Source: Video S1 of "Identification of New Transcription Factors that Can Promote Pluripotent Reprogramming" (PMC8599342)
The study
The authors make induced pluripotent stem cells (iPSCs) from human urine cells with episomal vectors, test what adding TEAD2, TEAD4 or ZIC3 to the reprogramming mix does, and then examine the resulting lines, including how they respond to a cardiac differentiation protocol. The human embryonic stem cell line H1 is used as a reference.

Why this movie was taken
It is the H1 reference in a set of five movies; the other four show iPSC lines put through the same protocol. H1 cells were plated as a monolayer on Matrigel, treated with CHIR99021 (day 0 to 1) and then IWP2 (from day 3) in RPMI medium without albumin, and kept in cardiomyocyte maintenance medium from day 7. The culture is filmed at day 15. It is a single transmitted-light field with no fluorescent marker; the brown and blue-grey tones are not a reported stain or label. The frame interval, total duration and scale are not given, and no clock or scale bar is visible in the frames.

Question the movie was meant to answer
What do the cells look like at day 15 of the protocol, and is there any movement in the culture; if so, where and with what timing?

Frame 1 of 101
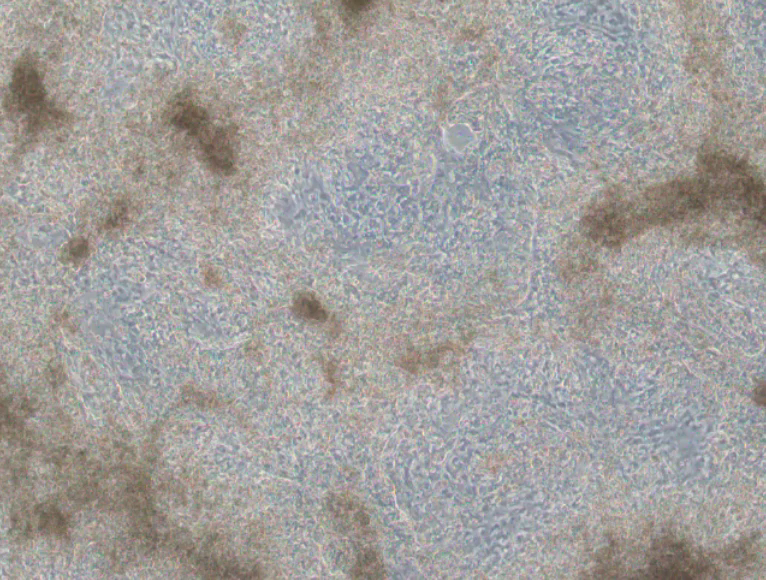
By day 15 the H1 cells have grown into a confluent, uneven sheet: a densely packed, fine-textured layer in which single cells are hard to separate, crossed by thin bright strands and interrupted by dense clumps and ridges that block the transmitted light. Those dense areas are probably places where cells have piled up several layers deep, although some could hold dead cells. Form alone cannot tell cardiomyocytes from the stromal or other mesodermal cells that usually accompany them.

The protocol imitates early heart development. CHIR99021 inhibits GSK3, so β-catenin builds up and pushes pluripotent cells toward mesoderm; IWP2 then blocks Wnt secretion, which lets that mesoderm take on a cardiac fate. In other cultures made this way, cardiomyocytes assemble sarcomeres and start beating spontaneously within about one to two weeks. Membrane depolarisation opens calcium channels, calcium released from the sarcoplasmic reticulum drives myosin along actin, and gap junctions pass the excitation on, so coupled cells shorten together and pull on passive neighbours.

A single frame cannot show contraction. The test is whether parts of this sheet shift and return repeatedly, whether they do so together, and whether the dense ridges or the flatter layer move; slow one-way displacement would instead suggest migration or drift.

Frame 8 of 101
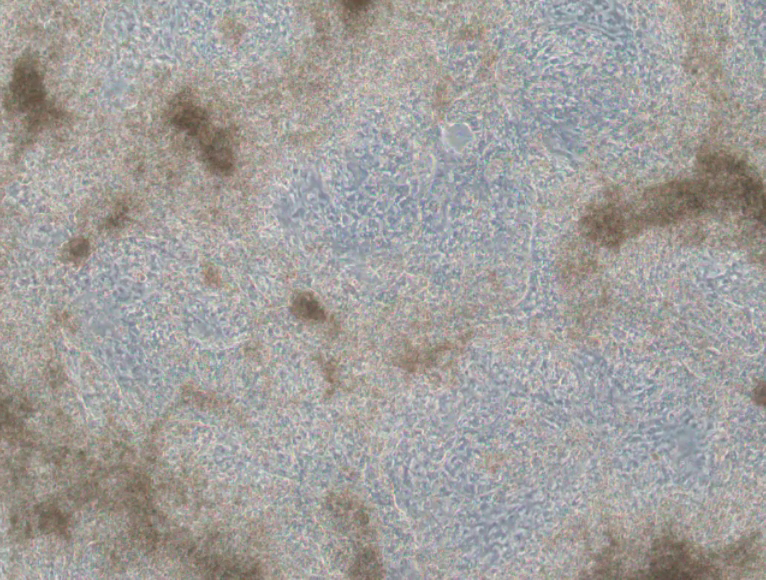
The sheet is already beating: its first clear pull starts within this interval. The small rounded clump is drawn outward until about frame 4, then reverses. Between frames 5 and 6 the central dense clump and the diffuse patch beside it jump toward it, and the rounded clump travels inward to meet them through frame 8. The gap between the two clumps closes by about a tenth of the rounded clump's diameter. The flat sheet between the broad ridge and the dense masses at its margin slides toward the ridge at the same time, and the ridge starts to shift toward the centre.

One finely textured patch above the ridge stays nearly still, so the dish has not moved and the tissue is deforming within itself. Opposed, sudden motion suits cardiomyocytes shortening between these points, with the clumps carried as markers; crawling cells would not reverse within a few frames. Displacement alone cannot say which cells contract, since soft, passive regions may travel farthest. Whether the sheet springs back will test the reading.

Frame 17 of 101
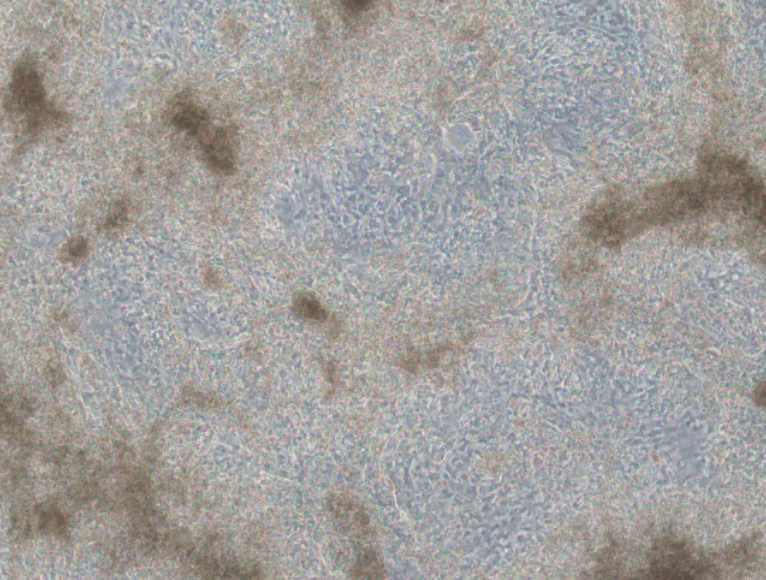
The sheet completes its first beat and springs back, region by region. The rounded and central clumps are closest at about frame 10. The central clump then recoils between frames 11 and 13, with the diffuse patch a frame or so behind. The flat sheet stays drawn toward the broad ridge until about frame 13 and then returns quickly by frame 17. The rounded clump drifts outward from frame 11 and steps outward sharply at frame 17, carrying the outermost clump and the faint small clump with it.

A reversal across nearly the whole field confirms contraction and relaxation, and rules out migration. In cardiomyocytes, calcium is pumped back into the sarcoplasmic reticulum, cross-bridges detach, and stretched matrix and neighbours restore the shape; calcium is not visible here. The staggered return means that the regions do not relax as one unit. The late outward step of the rounded clump could be elastic recoil, or a tug from cells farther out that have begun to shorten. No moment of stillness separates the two.

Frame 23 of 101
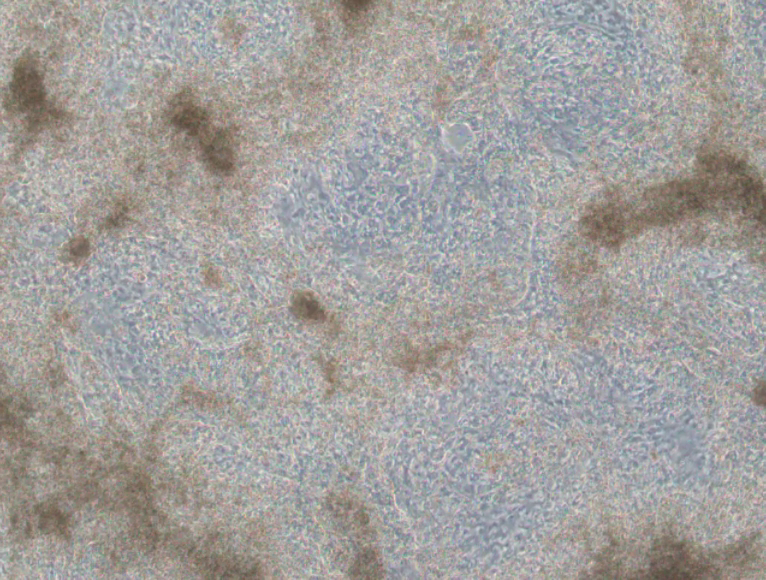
The sheet begins its second beat, repeating the first in the same places and order. The rounded clump and central clump are widest apart at about frame 18, fourteen frames after the previous widest point. The central clump then jumps toward the rounded clump by frames 20 to 21, and the diffuse patch follows by frame 22. The rounded clump moves inward through frame 23, and the flat sheet slides toward the broad ridge, which itself starts shifting toward the centre.

The repeat of timing and direction shows spontaneous beating rather than a single twitch. It implies that some cells depolarise on their own and excite the others at a steady pace. In other immature stem-cell-derived cardiomyocytes, membrane pacemaker currents and calcium leaking from the sarcoplasmic reticulum together bring the cell to threshold; neither is visible here. The central clump leads and the flat sheet follows, so the tissue is not pulled all at once. Either excitation reaches the regions in turn, or force takes time to spread through soft tissue. The pull is still under way at frame 23.

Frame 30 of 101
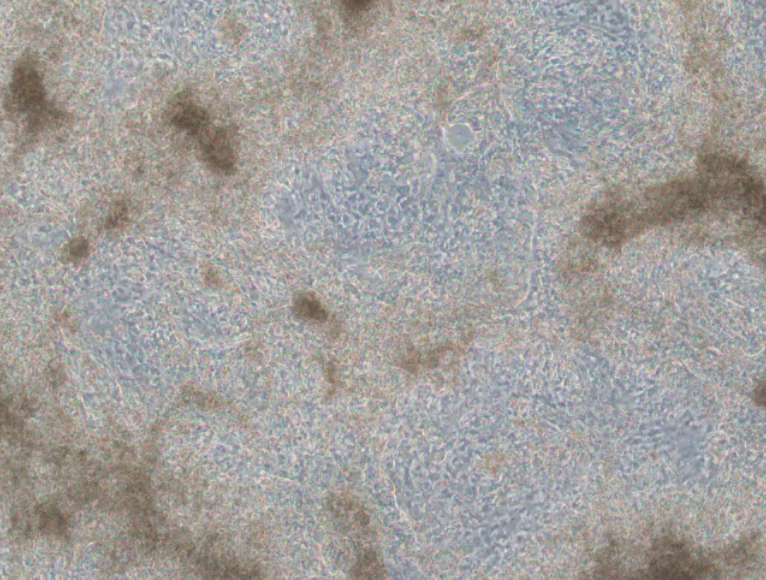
The sheet finishes its second pull and relaxes, and shortening appears to pass across it. The tissue around the faint small clump, between the two-lobed aggregate and the central clump, is most compact at about frame 24. The tissue beyond the central clump follows at about frame 25, and the tissue at the near end of the broad ridge at about frame 28. Each region loses and regains only a few percent of its area. The rounded and central clumps are closest at frame 25; the central clump recoils by frame 27, and the flat sheet springs away from the ridge between frames 28 and 30.

An ordered sequence is what a travelling contraction would give: coupled cardiomyocytes excite their neighbours through gap junctions, and each patch shortens as the front arrives. Passive stretching would also produce alternating zones, because one patch that shortens must lengthen those beside it. The order therefore supports a travelling contraction without proving it. The closest approach comes about 15 frames after the first, so the rhythm holds.

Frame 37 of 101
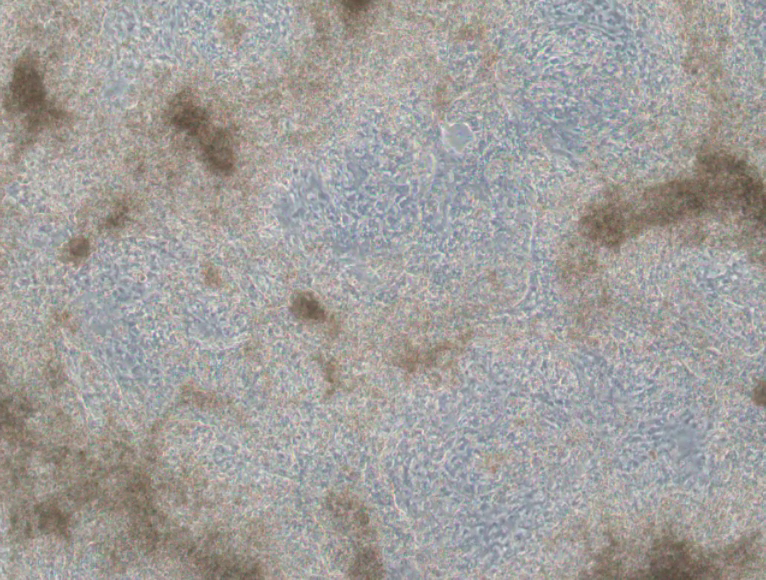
The sheet makes its third pull. The rounded clump, with the outermost clump and the two-lobed aggregate, first steps outward, and the gap to the centre is widest at frame 33, about 15 frames after the previous widest point. The central clump then jumps toward it by frame 35, the patch follows by frame 36, and by frame 37 the rounded clump has crossed back inward. The flat sheet, moving toward the ridge since about frame 32, is well on its way, and the ridge has begun to shift toward the centre.

The outward step just before each pull is now a regular part of the cycle. Cells beyond the rounded clump may shorten first and tug it outward, or the inner tissue may be giving up its last tension. The first would place the start of the contraction toward that outer side; the movie cannot decide, because it shows where tissue goes but not which cells pull. The stretch before shortening may also load the tissue that is about to contract.

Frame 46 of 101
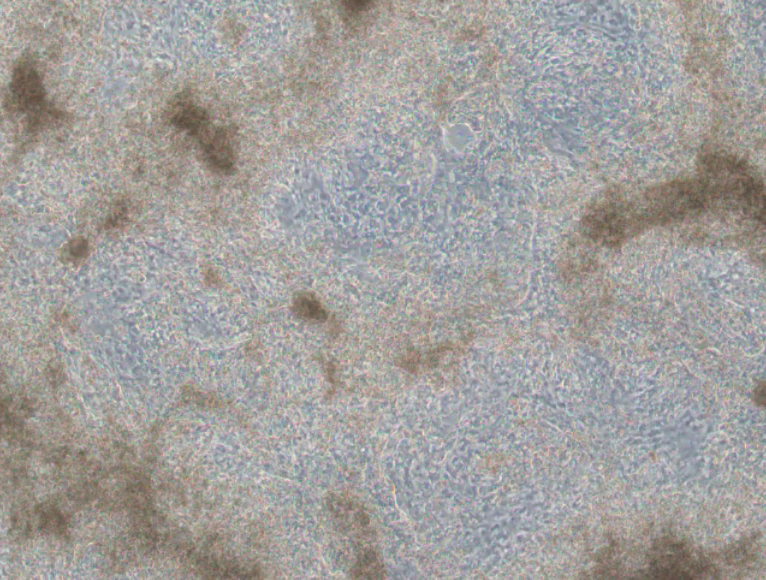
The sheet completes its third beat with the same staggered recoil. The rounded and central clumps are closest at frame 39. The central clump then recoils by frame 42, and the patch by about frame 44. The flat sheet is held against the ridge from about frame 39 to 42 and then springs back by frame 46, while the broad ridge returns outward. The rounded clump moves steadily outward after frame 40.

The clumps stay apart at a nearly constant distance from about frame 42 to 46, but the sheet is not resting: both are moving outward from the pull at different speeds, and the flat sheet makes its fastest movement then. A gap between two markers can therefore look like diastole while other tissue is still active. The flat sheet holds its displaced position for several frames and leaves it quickly. This could mean that cells there or beside it sustain shortening while calcium is high and then relax together, although a passive sheet pulled by its neighbours would follow a similar course.

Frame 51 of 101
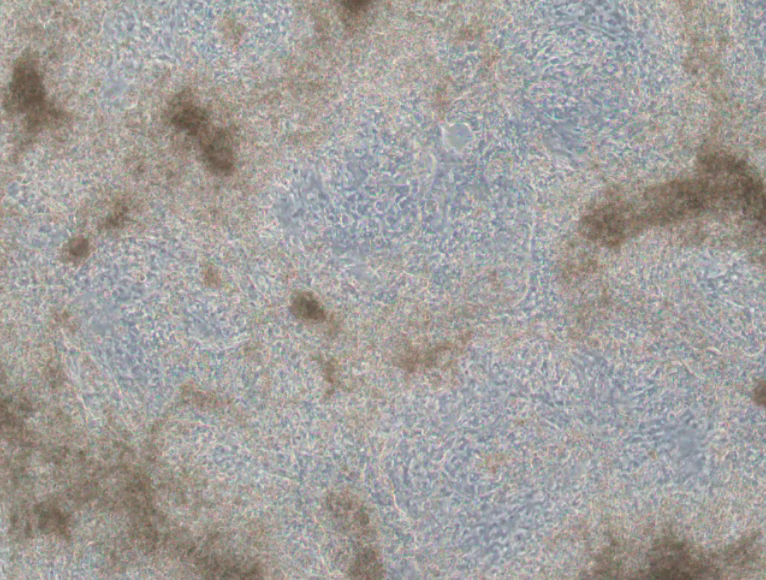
The sheet makes its fourth pull. The rounded clump steps outward by frame 47, when the gap to the centre is widest, 14 frames after the last widest point. The central clump starts toward it at frame 48 and has made most of its jump by frame 49, with the patch close behind. The rounded clump reverses at about the same time and travels inward through frame 51, as do the outermost clump and the two-lobed aggregate, and the flat sheet slides toward the ridge.

The outermost clump and the rounded clump move in near step, so a broad band of tissue on that side is carried together. The still point lies elsewhere, in the finely textured patch above the ridge, which could hold non-contractile or firmly anchored cells, or could simply be where opposing pulls balance. The jump of the central clump within two or three frames suits fast calcium release and cross-bridge engagement in coupled cardiomyocytes. The pull is still building at frame 51: the clumps are close but have not reached their nearest approach.

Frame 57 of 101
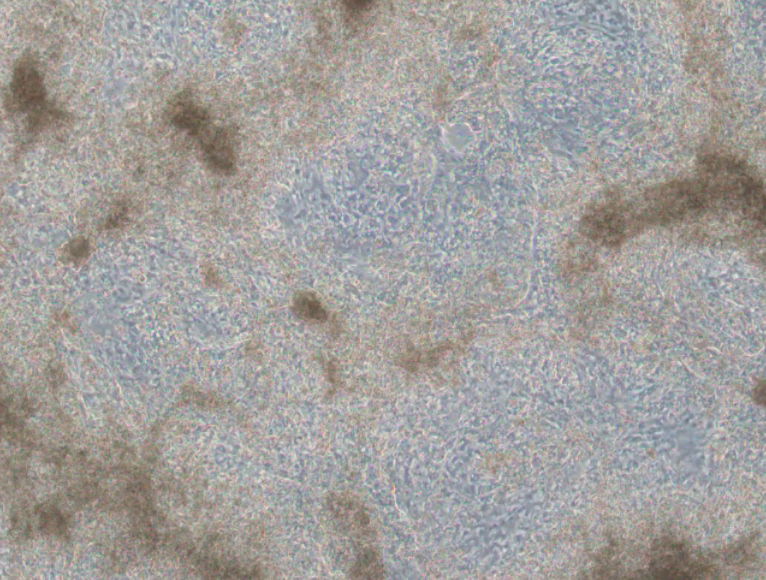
The sheet completes its fourth pull and starts to relax. The rounded clump keeps moving inward to frames 54 to 55, and the two clumps are closest at frame 54. The central clump then recoils by frame 57. Compaction again passes in order: around the faint small clump near frame 53, beyond the central clump near frame 55, and at the near end of the ridge near frame 57. The flat sheet stays drawn up to the ridge through frame 56 and has just begun to return, while the ridge is already moving back.

Different regions are therefore in different stages of one beat, the centre recoiling while the flat sheet is still displaced. In other stem-cell-derived cardiomyocyte sheets, excitation crossed the sheet in one direction while contraction began at several sites and relaxation spread from the middle [PMC7511828]. The order of movement here need not match the order of excitation, because local calcium release, tension and anchorage also set the timing. A recurring order still argues for coupled cells, since independently beating patches would drift out of step.

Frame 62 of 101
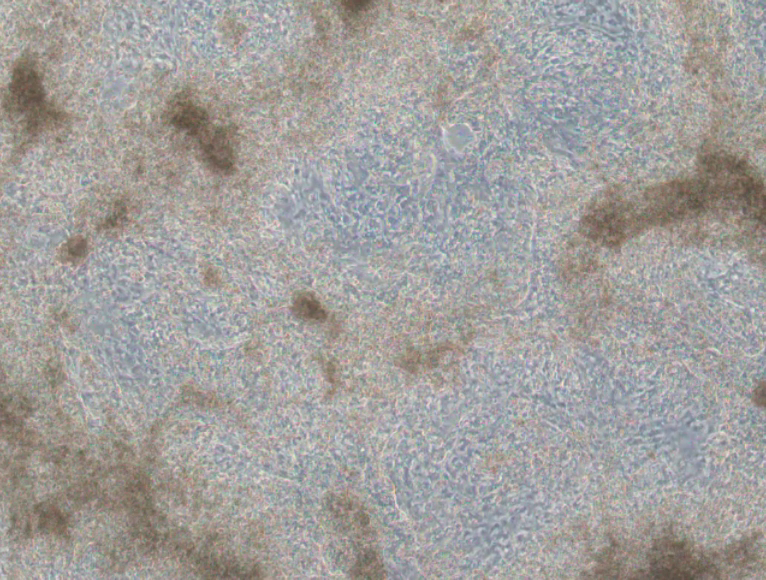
The sheet relaxes from the fourth pull without coming to rest. The flat sheet springs away from the ridge by frame 60, its fastest movement of the beat. The rounded clump moves steadily outward and, with the outermost clump, steps farther out by frame 62, widening the gap to the centre to its maximum. The central clump creeps the other way, toward the rounded clump, after its recoil. The broad ridge returns to its outward position near frame 60 and then starts back.

No interval of shared stillness appears between this beat and the next. A sheet excited all at once at a slow rate should pause everywhere while its cells wait for the next depolarisation. Continuous movement instead means that some part is shortening or recoiling at every moment, as when contraction takes most of the cycle to cross the tissue, or when slow elastic recoil fills the gap. Each patch of cardiomyocytes may still have its own relaxed phase, hidden in these displacements by pulls from its neighbours.

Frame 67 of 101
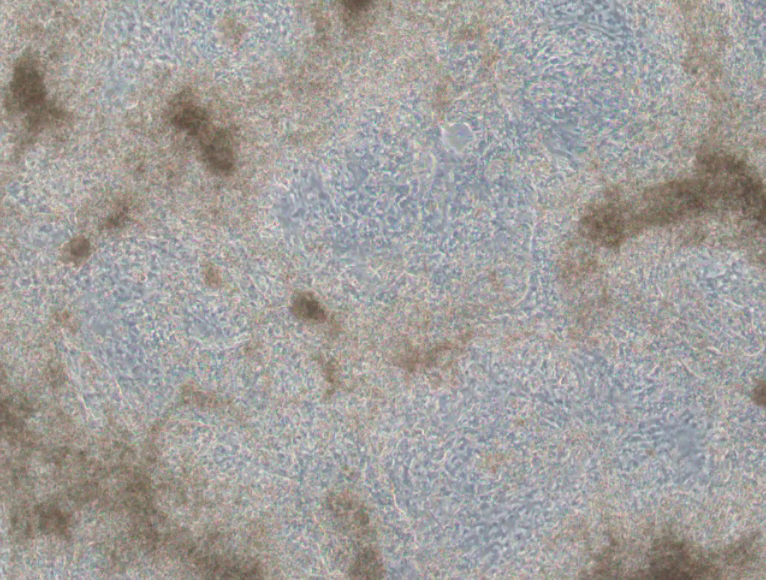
The sheet makes its fifth pull. From frame 63 the central clump moves toward the rounded clump and reaches its farthest position at frame 65, with the patch following at frame 66. The rounded clump travels inward through frame 67, and the gap has then nearly reached its minimum. The flat sheet slides toward the ridge, covering a distance comparable to that of the rounded clump, and the ridge moves toward the centre. The last step looks abrupt, probably because the recording skips a little time there.

The pull draws tissue toward the middle of the field from both sides, but the central clump leads and the ridge and flat sheet follow. Converging motion identifies this as the shortening half of the beat for the central tissue. For the flat sheet the assignment is less sure: its travel toward the ridge could be its own shortening, or stretch imposed from the centre. Its large movement probably reflects thin, compliant tissue as much as strong contraction, so distance moved should not be read as force.

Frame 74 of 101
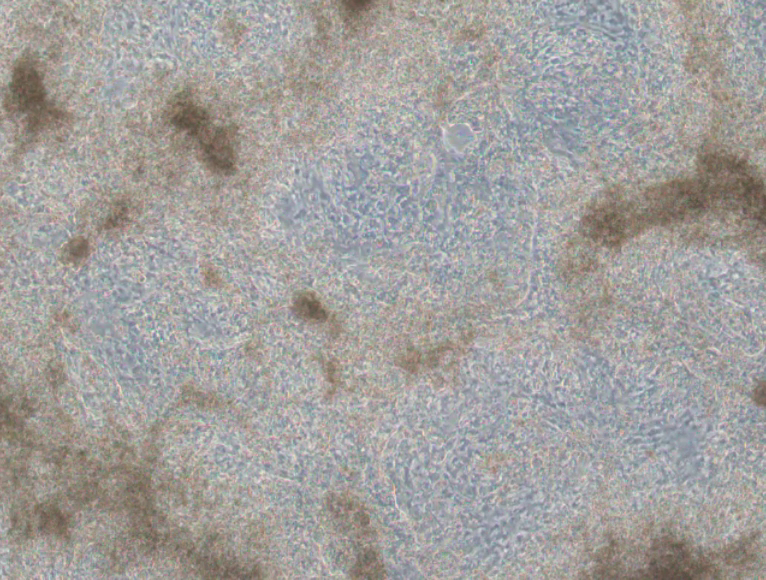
The sheet relaxes from the fifth pull in its usual order. The rounded and central clumps are closest at about frames 67 to 68. The central clump recoils by frame 71 and the patch by frame 72. The broad ridge returns over the same frames as these two, and the flat sheet, held near it through frame 71, springs back between frames 72 and 74. The rounded clump peaks inward at frame 69 and then moves outward more slowly.

The flat sheet returns in fewer frames than it took to be drawn up. In a cardiomyocyte sheet this fast phase could be active shortening of tissue on its far side, pulling it away from the ridge, rather than passive relaxation alone: the strip along its outer margin becomes more compact as the sheet returns. If so, the margin contracts late in the beat, when the centre is already long again, which would fit a contraction that travels from the centre toward that edge. Passive recoil into the same strip would look alike, so this remains a guess.

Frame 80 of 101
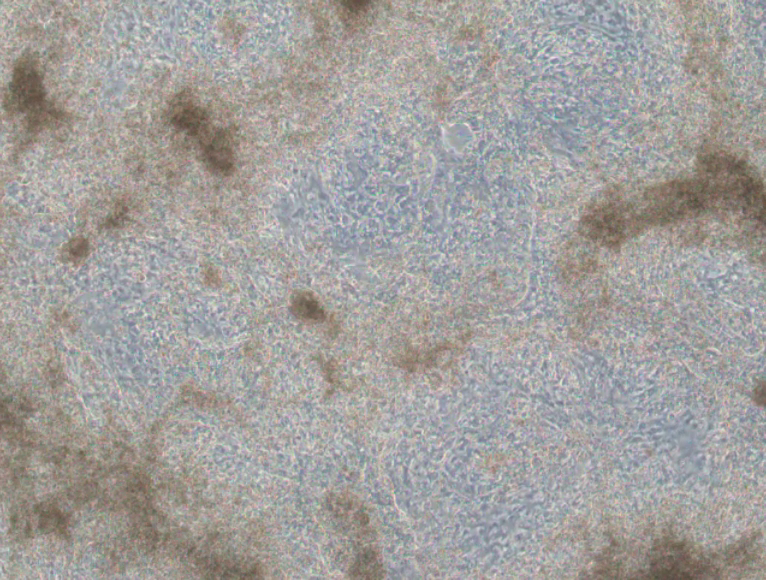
The sheet makes its sixth pull with undiminished size. The rounded clump steps outward by frames 76 to 77, and the gap to the central clump is widest at frame 76, 14 frames after the previous widest point. The central clump then jumps toward it, arriving by frame 79, and the patch by frames 79 to 80. The rounded clump moves inward through frame 80 and the flat sheet starts toward the ridge.

The size and order of the movements have stayed nearly the same over six pulls. Such constancy points to one stable source of excitation that captures the whole field: a fixed pacemaker group, excitation arriving from outside the view, or a wave that circulates and returns. Independent pacemakers would compete, and their beats would drift apart. It also suggests that each beat is followed by enough calcium reuptake to load the next, with no alternation between strong and weak contractions. The movie cannot distinguish the possible sources, because the membrane potential is not visible and the field may not contain the site where each beat starts.

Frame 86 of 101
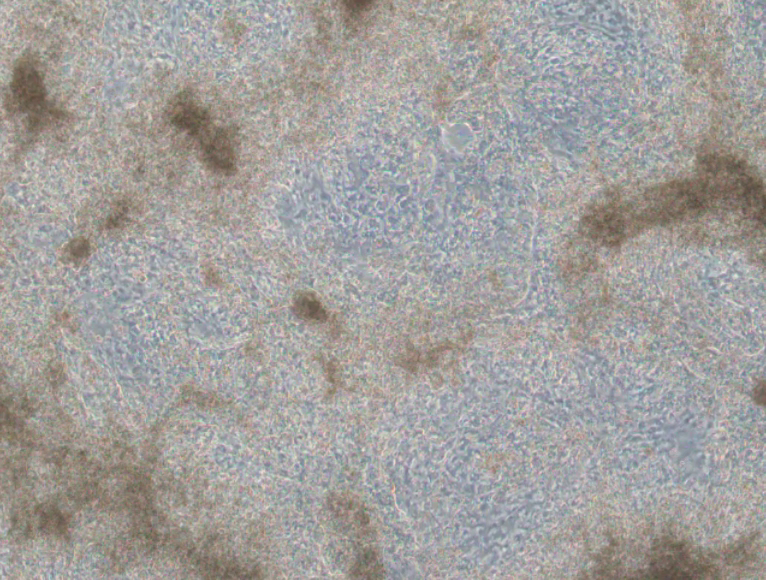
The sheet completes its sixth pull and begins an orderly recoil. The rounded clump moves inward to frames 83 to 84, and the two clumps are closest at frame 83, about 15 frames after the last time. The central clump then recoils, mostly between frames 84 and 86, while the rounded clump has just begun to move back outward. The broad ridge is drawn toward the centre until about frame 83 and has largely returned by frame 86. The flat sheet is still held near the ridge.

The rounded clump peaks inward several frames after the central clump has reached its farthest point, as in earlier beats, so their recoils are offset rather than opposed in step. That delay is part of the normal cycle and does not mean that relaxation has failed. It probably reflects the time for contraction to pass across the tissue and for force to spread through cells and matrix of differing stiffness. Patches of cardiomyocytes could also differ in how quickly they clear calcium, which this movie cannot report.

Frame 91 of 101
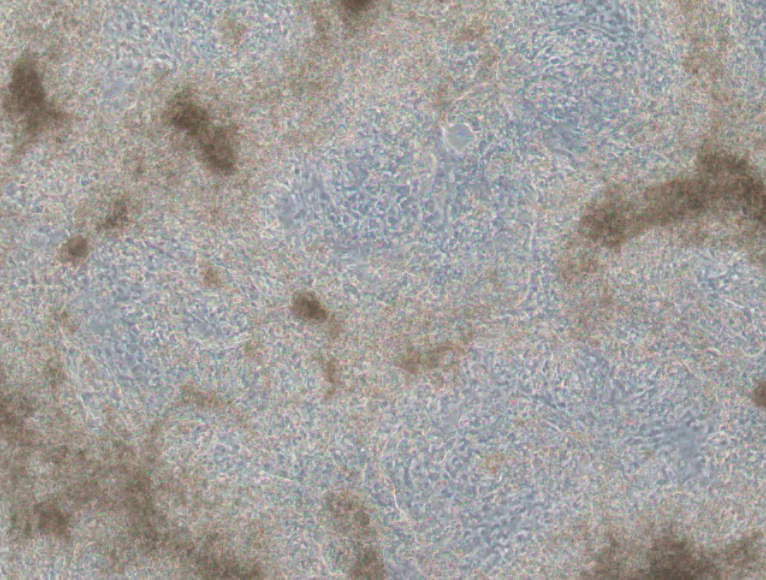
The sheet finishes relaxing from the sixth pull and is stretched outward before the next. The flat sheet springs away from the ridge by frame 89. The rounded clump moves steadily outward, with its largest step near frame 90, and by frame 91 the gap to the central clump is again at its widest, about 15 frames after the last widest point. The outermost clump and the faint small clump move outward in step with it. The central clump, already recoiled, creeps slightly toward the rounded clump.

The outward movement of the rounded clump is large and recurs before each pull, so it belongs to the beat rather than to a lagging recoil. Because the outermost clump and the faint clump share it, a whole band of tissue shifts toward that edge. Cardiomyocytes near or beyond the edge of the field could be contracting at this moment, which would mean that the beat is already under way there before the centre responds. Elastic recoil is the alternative.

